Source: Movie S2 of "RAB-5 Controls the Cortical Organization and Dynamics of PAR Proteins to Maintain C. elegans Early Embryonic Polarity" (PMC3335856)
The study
The authors use RNAi to deplete endocytic regulators, chiefly the small GTPase RAB-5, in early C. elegans embryos, and examine polarity, the cortical protein PAR-6 and the actin cytoskeleton.

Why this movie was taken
It is a wild-type reference for the polarity maintenance phase, the period after polarity has been established and before the zygote divides; companion movies show the establishment phase and rab-5(RNAi) embryos. The embryo expresses PAR-6::GFP, shown in greyscale (brighter means more signal). PAR-6 is one of the anterior PAR proteins. Imaging is by TIRF microscopy (60x objective), which detects only fluorophores within about 200 nm of the coverslip, so the view is of the cell cortex facing the glass, not the cell interior. Single panel, one frame per second, 197 frames (about 3 min 16 s if every frame is kept). No clock or scale bar is visible in the frames supplied. The paper's figures place anterior to the left; this is not stated for the movie itself.

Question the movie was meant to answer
How is PAR-6 signal distributed at the cortex during this phase, and how, if at all, does it change over time?

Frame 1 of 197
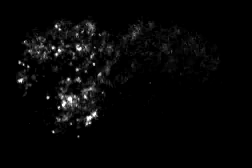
The subject is the cortex of the one-cell *C. elegans* embryo, the thin actomyosin layer beneath the plasma membrane where PAR proteins mark the head-tail axis. PAR-6 works with PAR-3, the kinase PKC-3 and the GTPase CDC-42 at the anterior. Other work shows that actomyosin flow first carries this complex forward, and that mutual exclusion with posterior PAR-1, PAR-2 and LGL-1 then holds the boundary. PAR-6 exchanges between cortex and cytoplasm, so a stable domain must be continually renewed. The movie asks how PAR-6 is arranged at the wild-type cortex and whether that changes before division, as a reference for embryos lacking RAB-5, which acts in early endocytic traffic.

The zygote is already polarized: PAR-6 is concentrated in one half, presumably the anterior, as bright puncta and irregular patches over a dimmer haze, while the other half carries only faint, diffuse signal. The puncta are probably PAR-6 clustered with PAR-3, and the haze a more mobile CDC-42-associated pool, though one label cannot separate them, nor exclude endosomes just under the membrane. Gaps within the anterior domain, and the dark lower part of the posterior half, may be cortex lifted beyond TIRF range rather than cortex lacking PAR-6.

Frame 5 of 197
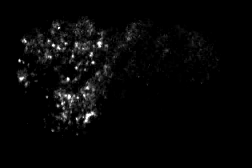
The anterior domain holds its extent while its contents turn over within seconds, as expected if polarity is maintained by continual renewal rather than by a fixed scaffold. Over about 4 s, PAR-6 stays concentrated in the same half and the posterior cortex gains no bright patches.

PAR-6 shows two behaviours. Several compact puncta in the sparse middle of the domain persist, shifting slightly and together, mainly across the long axis, with no clear flow toward either pole. Larger accumulations remodel: the brightest one, in the lower lobe, already holds two compact foci in dense haze. As the haze thins, a ring-like outline shows for about a second around the third second, and separate puncta remain. Meanwhile another bright focus builds near the domain's posterior edge. The persistent puncta fit stable PAR-6 assemblies tethered to the cortex. The remodelling patches probably reflect exchange with cytoplasm or reorganizing actin. The brief ring may be no more than neighbouring foci around a gap, or membrane folding or a vesicle beneath the membrane. Nothing here distinguishes these possibilities.

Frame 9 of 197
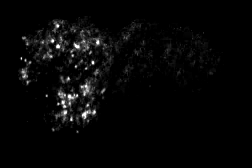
The anterior domain keeps renewing itself internally without spreading: over another 4 s PAR-6 stays confined to the same half, and the posterior cortex shows only faint, shifting haze. Several isolated puncta hold their places relative to one another, which supports a cortex-anchored pool with lifetimes of at least several seconds and little net flow.

The more mobile signal changes faster. At the domain's anterior margin, a bright patch clears at its centre to form a ring within about 2 s, then breaks into small foci over the next 2 s. This repeats the earlier ring in the lower lobe, so rings may be a recurring stage of patch remodelling, perhaps local actin rearrangement or membrane movement; neither is labelled. Along the domain's posterior edge, a diagonal strand of PAR-6 haze sharpens briefly, then breaks up. PAR-6 there may be exchanging with cytoplasm, but a shallow cortical fold shifting relative to the glass could look the same in TIRF.

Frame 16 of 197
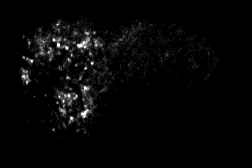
PAR-6 still keeps its asymmetric distribution while the anterior pool reorganizes: over about 7 s it remains concentrated in the same half, and the posterior cortex gains no lasting puncta. The faint diagonal bands near the boundary sharpen for only a second or so, so they are not evidence that the domain is spreading.

Several isolated puncta in the mid-domain remain in nearly the same arrangement, extending the anchored pool's visible lifetime beyond 10 s and arguing against strong, sustained flow there. Two of them, and a lone punctum beside the lower lobe, dim in place late in the interval, probably through loss of PAR-6 subunits or slight movement out of TIRF range.

Elsewhere PAR-6 gathers locally. A diffuse patch on the posterior side of the lower lobe tightens into a compact focus, and separate foci in the upper domain join into an elongated patch, while the lobe's other cluster becomes more diffuse. Recruitment, clustering or local actin contraction could each do this.

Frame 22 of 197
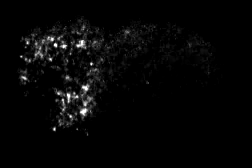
The anterior cortex now seems to carry part of its PAR-6 slowly forward. Two compact puncta in the upper domain advance steadily toward the presumed anterior pole over 6 s, and puncta nearest that pole shift forward most, while a mid-domain punctum barely moves and the lower foci shift instead across the long axis. Different parts of the cortex therefore move differently, so the whole embryo is not simply drifting. Slow actomyosin flow could drag anchored clusters, although local cortical deformation could do the same.

Anchored puncta also have different fates: one mid-domain punctum nearly vanishes around the third second, then regains brightness at the same place, whereas two neighbours fade and stay dim. The recovery favours brief movement out of TIRF range, or loss and re-recruitment at a persistent site.

In the lower lobe, separate foci become short parallel streaks, perhaps aligned by actin or a membrane fold. The posterior cortex still gains no lasting bright patches, so polarity holds.

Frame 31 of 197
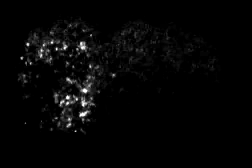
Local clustering and dispersal of PAR-6 now appear as one sequence. In the upper anterior domain, a hazy patch condenses into a compact focus over about 5 s, opens at its centre within the next second or two, and breaks into small foci. A neighbouring patch nearer the anterior pole also tightens, then resolves into two puncta. The ring-like stage again lasts only about a second, so it may be a brief step in dispersal or simply a few foci around a gap. Actin contraction and relaxation, or recruitment followed by loss, could drive the whole cycle.

The forward movement does not continue. Puncta in both lobes and near the pole instead shift together, slightly across the long axis, as expected if the embryo or its whole cortex moves. The earlier evidence for flow was therefore at most a brief episode.

The posterior cortex holds one faint punctum for about 3 s before it disappears, and another appears just beyond the boundary at the end. PAR-6 may reach this cortex without being retained, although passing vesicles could look the same.

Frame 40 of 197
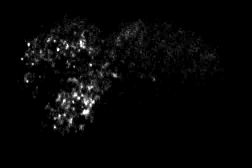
The anterior pool mixes PAR-6 assemblies of very different lifetimes, while the domain itself persists. The bright cluster at the lower lobe's posterior edge splits into two foci within about 3 s and is only haze a second later; new foci form nearby by the end. This cluster breaks up without an obvious central ring, so a ring is not an obligatory stage. Just below it, another cluster stays bright throughout. Such different fates in neighbouring clusters suggest local control of assembly or anchoring.

Isolated puncta in the upper and mid-domain keep nearly the same spacing, but those in the lower lobe creep toward the posterior by about 1% of the embryo's visible length, and that part of the boundary goes with them. Slow cortical flow or local stretching could do this, as could changing contact with the glass.

At the boundary, PAR-6 haze becomes more visible and briefly aligns into a straight diagonal band, probably a shallow cortical fold or closer contact with the glass. The punctum just beyond the boundary fades and reappears at about the same site, and a dim one appears farther posterior in the last 2 s. Posterior cortex may therefore capture PAR-6 occasionally, but shows no lasting accumulation.

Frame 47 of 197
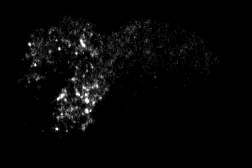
PAR-6 mostly condenses locally over these 7 s, while the anterior domain as a whole edges backward. At the top of the lower lobe, a hazy arc tightens into a compact punctum within about 2 s and remains there. At the lobe's anterior margin, neighbouring foci merge into one elongated patch over about 5 s, and the cluster that stayed bright before becomes rounder. Local actomyosin contraction or PAR-3-dependent clustering could do this. Because the merged patch lies along a sharpening edge where haze disappears, a cortical fold or lifting from the glass may contribute.

Mid-domain, one long-lived punctum fades as small foci and haze appear around it, through recruitment or closer glass contact. Puncta throughout the anterior cortex now shift toward the posterior by about 1% of the embryo's visible length, near the anterior pole as much as in the lower lobe. The domain is therefore moving rather than spreading at its edge, through slow cortical flow or a slight change in the embryo's shape or position.

The farther posterior punctum flashes twice, at about 1 and 4 s, then dims but remains detectable at nearly the same site. Posterior cortex can therefore hold an isolated PAR-6 spot for several seconds, longer than I implied earlier, without building a lasting patch.

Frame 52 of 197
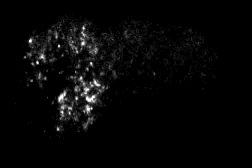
The anterior domain breaks down and rebuilds PAR-6 clusters within about 5 s while keeping its extent. The lower lobe's brightest compact cluster fragments by the second second, joins a network of smaller foci, then gives way to a broad, curved patch at nearly the same site. Local actomyosin remodelling could rearrange existing PAR-6, or cytoplasmic PAR-6 could be captured there again; total signal cannot separate these. The upper elongated patch thins and splits into foci, whereas the patch at the lobe's anterior margin persists, so turnover is not synchronized.

The compact punctum at the top of the lower lobe fades within 2 s, so its condensation was more transient than I implied. Puncta in both lobes and the isolated posterior punctum shift the same way across the long axis, so the movement involves the cortex of both halves. Only the lobe's lowest punctum, near the edge of the glass contact, barely moves. The embryo may be rolling slightly or its cortex sliding around the axis, with some local deformation at that edge.

The posterior punctum brightens for about 2 s, then dims near the same site. That fits repeated capture or vertical movement through the TIRF zone, without lasting accumulation.

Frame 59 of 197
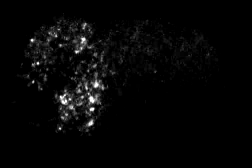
The anterior domain holds its boundary while PAR-6 gathers from broad patches into denser clusters, most clearly in the lower lobe. The elongated patch at the lobe's anterior margin becomes compact by the fifth second, then opens into an incomplete ring over the last two. This supports condensation followed by opening as a recurrent route, though not an obligatory one: the curved posterior patch fragments, tightens into a bright focus by the fifth second and stays compact. Pulsed actomyosin contraction and relaxation, or local assembly and loss, could explain both; vertical membrane movement could also create a ring in TIRF.

Upper foci likewise condense, then extend into a short chain at the end. Several long-lived puncta persist with a small, broadly shared posterior-directed shift that includes the isolated posterior punctum, favouring slight embryo drift over cortical flow. That posterior punctum brightens around the fifth second and dims but remains detectable, so rare PAR-6 retention there still does not seed a spreading domain.

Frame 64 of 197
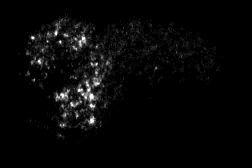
The anterior domain remakes its clusters at persistent sites while the boundary holds. In the lower lobe, the incomplete ring at the anterior margin does not clear outward: it closes into a patch within a second, breaks into foci, and is still a bright, irregular cluster at the end. Opening is therefore not always a step toward dispersal. Nearby, the lowest large patch loosens by the fourth second, then becomes compact again a second later, while a posterior-edge focus splits into a row of foci and re-forms. This favours a local cortical scaffold or contractile site that repeatedly gathers PAR-6, although vertical movement through the TIRF zone could contribute.

Two new foci appear just inside the boundary: one becomes a pair and persists, the other fades to haze. Long-lived puncta in both lobes and the isolated posterior punctum shift together across the long axis by about 1% of the embryo's visible length, while the embryo's outline stays put. This fits a slight roll, or the whole cortex turning around the axis, better than flow confined to the anterior domain. The posterior punctum flares, vanishes briefly and returns, without seeding accumulation.

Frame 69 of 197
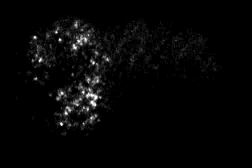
The anterior domain keeps recycling PAR-6 clusters while its boundary stays put, and over these 5 s clusters dissolve and gather at the same time. The lowest large patch in the lower lobe, which had just recompacted, dims within a second and spreads into small foci without regaining its density. Nearby, a pair of weak foci tightens into one compact punctum that persists. The anterior-margin cluster loosens into an arc, then regathers as separate foci at the same place, again suggesting a persistent local site, perhaps a contractile or PAR-3-rich one.

A compact focus re-forms at the domain's posterior edge within the first second, close to where one had just faded, and remains with some flicker, so PAR-6 can be captured and kept right up to the boundary. By contrast, the isolated posterior punctum brightens for a second, then is lost, leaving at most faint haze. Disassembly or movement out of TIRF range could explain this. Either way, it seeded no posterior patch. Anterior puncta keep shifting across the long axis in the same direction as before, still without net movement toward either pole, so the slow roll or turning of the cortex continues.

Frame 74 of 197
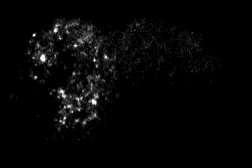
The anterior domain disperses some PAR-6 clusters while concentrating PAR-6 at another site, so turnover remains local. In the upper domain, the large multi-focus patch tightens by the second second, loosens, and is mostly haze by the end, leaving a compact punctum beside it. Near the anterior pole, a modest punctum grows over the same 5 s into one of the brightest spots. Gradual recruitment or merging of neighbouring foci fits this growth better than flicker, though closer contact with the glass could add to it.

In the lower lobe, the bright network near the posterior edge thins, but one compact focus persists within it. The anterior-margin cluster opens slightly, condenses a second later, then elongates again, further support for a persistent gathering site.

Isolated puncta keep their spacing and continue to shift together across the long axis, now by about 3% of the embryo's visible length over 15 s, while the embryo's outline has not followed. The cortex, or the whole cell within its shell, is probably turning slowly around its long axis. A focus at the boundary blurs, then sharpens in place, while posterior cortex shows only faint haze: the lost posterior punctum has not returned.

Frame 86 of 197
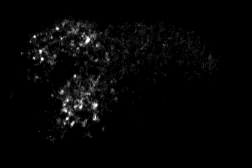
The anterior domain disperses a PAR-6 cluster at one site while building one at another, and its boundary moves little. Near the anterior pole, the recently grown bright spot draws out into a short curved streak over about 6 s, then resolves into separate puncta over the next 4 to 6 s. This cluster breaks up without clearing at its centre, like the lower-lobe cluster seen earlier, perhaps as local cortical tension relaxes or as PAR-6 is lost between firmer anchors.

Meanwhile, in the posterior part of the upper domain, haze left near an earlier dispersed patch gathers into foci by about 8 s and one bright cluster by 12 s. Regathering close to a former cluster supports persistent recruiting or contractile sites.

Two isolated upper puncta survive with little net movement, so the earlier cross-axis shift has paused, whereas the lowest punctum near the pole loosens into faint haze. The lower lobe's posterior-edge focus dims and recovers in place. Posterior cortex gains only faint haze, with dim spots just beyond the lower boundary at the end.

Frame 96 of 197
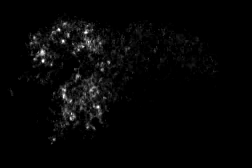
The anterior domain shifts much of its PAR-6 from dense clusters to haze over these 10 s. The upper domain's recently built cluster stays bright for about 6 s, then loosens into broad haze with small foci. Many lower-lobe foci also give way to a dimmer mesh, so the two lobes now loosen over the same few seconds, although earlier turnover looked unsynchronized. Total PAR-6 signal in each lobe hardly changes while its brightest foci dim, so PAR-6 is spreading out rather than leaving the cortex. Widespread cortical relaxation or disassembly into smaller units could do this; poorer contact with the glass would have dimmed the haze as well.

Gathering continues locally. At the lower lobe's anterior margin, foci line up into an arc by about 8 s, then shorten into a bright curved streak, perhaps along actin or a cortical fold. Between the lobes, compact puncta appear just inside the boundary within 3 s, and at least one remains, dimmer, at the end.

Puncta creep toward the posterior again, most in the lower lobe, by about 1% of the embryo's visible length, and that part of the boundary edges back with them. The dim spots beyond the lower boundary have gone, and posterior cortex retains only haze.

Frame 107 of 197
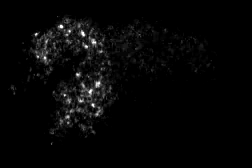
The anterior domain gathers PAR-6 back into dense clusters, almost fully in the upper lobe but only partly in the lower one, so the loosening did not begin a loss of the domain. In the posterior part of the upper domain, haze persists for about 5 s, draws into a row of foci by 7 s, and ends as several compact puncta. In the lower lobe, foci near the boundary align into a diagonal streak by 5 s, which then changes orientation and resolves into two bright clusters. Pulsed actomyosin contraction could gather PAR-6 this way, as could renewed PAR-3-dependent clustering.

Near the anterior pole, meanwhile, the large cluster disperses within about 4 s, although a punctum beside it persists. A punctum atop the lower lobe nearly disappears around 5 s, then returns at the same site, through re-recruitment or movement through the TIRF zone.

Puncta just inside the boundary fade to faint spots, yet the posterior cortex still carries only haze: clusters can be lost at the edge without the domain spreading.

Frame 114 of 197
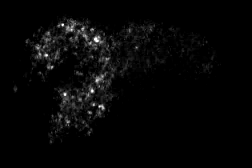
The anterior domain keeps some PAR-6 assemblies in place while others beside them dissolve. In the posterior part of the upper domain, three neighbouring puncta diverge: the one nearest the sparse mid-domain is lost within about 4 s, another holds for 5 s and then loosens into haze, and the third persists and ends larger and brighter. Selective anchoring or recruitment could favour one site, or a small contraction could gather PAR-6 there.

At the lower lobe's anterior margin, a single punctum becomes a pair within 2 s, then one compact focus by the end. Atop the lobe, the punctum again smears, sharpens and smears at the same site, strengthening the case for a fixed site visited repeatedly, whether by PAR-6 re-recruitment or by membrane moving through the TIRF zone.

The pair near the anterior pole keeps its spacing and slides slightly across the long axis, as do puncta elsewhere in both lobes, so the slow turning of the cortex or embryo has resumed. Haze strengthens slightly just beyond the upper boundary, with one dim spot in the last second or two; this is too brief to show spreading.

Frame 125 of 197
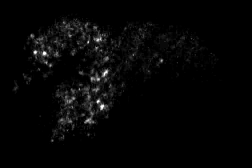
The anterior domain rebuilds PAR-6 clusters near the pole and at its posterior edge while older ones nearby come apart. In the upper domain, the punctum that had just grown splits into small foci within 2 s, so its growth did not mean lasting anchorage, although foci keep regathering around that site. Near the anterior pole, a long-lived punctum enlarges by 4 s, then compacts, and a neighbour brightens over the following 6 s. Both stay almost in place, favouring local recruitment over flow.

At the lower lobe's posterior edge, two foci become a hook-shaped patch that condenses by 7 s and resolves into two puncta by 11 s. Pulsed contraction or PAR-3-dependent clustering could do this. The lobe's anterior-margin focus meanwhile loosens into haze.

On the posterior cortex, the dim spot near the boundary disappears by 4 s. Farther back, another punctum appears faintly by 2 to 3 s, flickers nearly off twice, and shines most brightly from 6 s on while holding its site to the end. It is probably a rare capture or a vesicle lingering beneath the membrane. No domain grows around it.

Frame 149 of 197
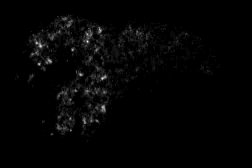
The anterior domain begins to lose cortical PAR-6 over these 24 s while keeping its asymmetry: its signal falls by about a fifth in the upper lobe and a third in the lower. Posterior haze dims by nearly a fifth too, so bleaching or glass contact may contribute, but the lower lobe loses more than either would predict if uniform. In other work, PAR-3 oligomers shrink during maintenance (PMC11383301), which could release PAR-6.

Clusters meanwhile fade and re-form near former sites. At the lower lobe's posterior edge, two foci merge into a bright cluster that dips for a second or two at about 18 to 20 s, recovers at once, and is dimmer by the end. A neighbouring cluster condenses within 4 s but is only haze by 12 s. A focus at the boundary also disperses and returns.

Near the anterior pole, the bright pair gives way to other foci within about 10 s. Puncta there and the lobe's lowest punctum slide across the long axis, whereas one at the mid-domain margin fades and brightens almost in place, suggesting local cortical deformation. A dark gap becomes clearer within the lobe, perhaps cortex lifting from the glass or losing PAR-6.

The posterior punctum flares at 4 s and is gone by 8 s, seeding no domain.

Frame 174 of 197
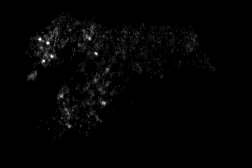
The anterior domain now holds more of its PAR-6 in a few compact puncta, while the haze around them thins, mainly in the lower lobe, which loses a further quarter or more of its signal. Posterior haze does not fall with it, so uniform bleaching cannot be the whole cause. One punctum near the anterior pole persists for all 25 s, creeping slightly inward. Assemblies there can therefore last longer than my last note implied. Two others beside it brighten over about 14 to 17 s and remain as separate puncta, and a fourth joins them.

The lower lobe's posterior-edge cluster fades by 8 s, re-forms by 10 s and then stays compact apart from brief dips, further support for a persistent recruiting or contractile site. At the lobe's anterior margin, haze likewise condenses into a focus that fades and returns. At the boundary, foci encircle a gap for a second or two at about 4 s, then a single focus regathers by 8 s and later loosens into a diagonal strand.

The mid-domain punctum is lost by 8 s and the dark gap there widens, through PAR-6 loss or cortex lifting from the glass. Posterior cortex carries only faint haze, so polarity holds.

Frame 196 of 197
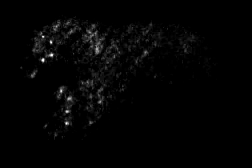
The anterior domain ends the movie still polarized, but with only about half the PAR-6 signal it began with, while posterior haze is about as bright as at the start. The decline has stopped: over these 22 s both lobes hold steady. In other work, PAR-3 oligomer size and density likewise fall to a plateau near half their peak during maintenance (PMC11383301), so PAR-6 may be settling with its scaffold.

Near the pole, one bright punctum stays put for the whole 22 s. Its three neighbours dim and recover at different times but keep nearly the same arrangement, so they are probably lasting cortical assemblies that exchange PAR-6 or move slightly through the TIRF zone.

At the upper domain's posterior edge, a punctum dims, enlarges by 11 s, then spreads into a hazy patch by 15 s. The lower lobe's posterior-edge cluster disperses within 7 s, so its compactness was temporary, and a dimmer focus returns nearby by 18 s. Along that lobe's anterior margin, haze condenses into a row of compact puncta, perhaps by contraction or PAR-3-dependent clustering.

Posterior haze gathers by 11 s and ends as a dim diagonal strand, possibly a cortical fold. It builds no bright PAR-6 domain, so asymmetry is maintained with local turnover.

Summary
The polarized zygote keeps PAR-6 in its anterior cortex while remaking many of the assemblies within it. In other work, actomyosin flow establishes this domain, and mutual exclusion with posterior PAR proteins maintains it. Here PAR-6 stays enriched in the presumed anterior half from 0 to 195 s, and the posterior carries mainly haze.

Within the domain, clusters condense, fragment and regather over about 2–10 s, whereas a minority of compact puncta can be followed for 50 to about 100 s. Ring-like forms last only a second or two and may be chance gaps between foci. Both lobes loosened at about 85–98 s with total signal unchanged, then regained clusters by 106 s, only partly in the lower lobe.

The cortex also moves slowly. From about 30 to 107 s anterior puncta creep toward the posterior by roughly 4–6% of the embryo's visible length, and over the whole movie the cortex shifts across the long axis by about 8% while the outline stays put, as if the embryo rolled or its cortex turned. From about 110 s anterior PAR-6 signal declines to about half, then levels off after about 170 s.

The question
PAR-6 occupies the anterior cortex as puncta and irregular clusters over haze, with a ragged boundary (frames 1, 31, 64, 107, 196). The boundary is not fixed: its lower part edges back by about 7% of the visible length between about 30 and 130 s, largely with the puncta, and then partly retreats as signal fades. Posterior puncta are rare and build no domain (frames 31, 64, 125).

PAR-6 does change over time. Anterior signal halves between about 110 and 170 s while posterior haze is little changed overall, so anterior–posterior contrast falls. The establishment-phase movie of the same reporter, at the same frame interval, loses only about a fifth over 200 s. Bleaching alone is therefore unlikely, though exposures may differ and altered glass contact remains possible. Other work reports less prominent PAR-6 clusters in maintenance (PMC5563072) and PAR-3 oligomers shrinking to a plateau (PMC11383301). One embryo and one label cannot reveal molecular exchange, the cause of clustering or the role of RAB-5.

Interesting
1. Anterior PAR-6 halves and then plateaus, perhaps because PAR-3 oligomers shrink. Confidence is moderate that the fall is real, low on cause. Image PAR-6 with PAR-3 and a membrane marker, with a bleaching control, and ask whether the two decline together.

2. Puncta lasting up to about 100 s sit among clusters that turn over in seconds, and both lobes loosen together without losing total signal (frames 81–107). Large PAR-3 oligomers, which in other work hardly leave the membrane while exchanging subunits (PMC11383301), could be the lasting sites; a drop in contractility could loosen the rest. Confidence is moderate for the lifetimes, low for cause, since the loosening was seen once. Image PAR-6 with PAR-3 and myosin (NMY-2), then inhibit myosin or deplete PAR-3 after polarity is established.

3. Isolated posterior puncta appear and flicker at one site for about 27 s (frames 39–65) and 16 s (frames 116–131). They could be PAR-6 briefly captured where exclusion is incomplete, or endosomes beneath the membrane. Confidence is moderate that they are real, low on identity. Label RAB-5 and PAR-3 with PAR-6, and compare punctum frequency after RAB-5 or PAR-1 depletion.

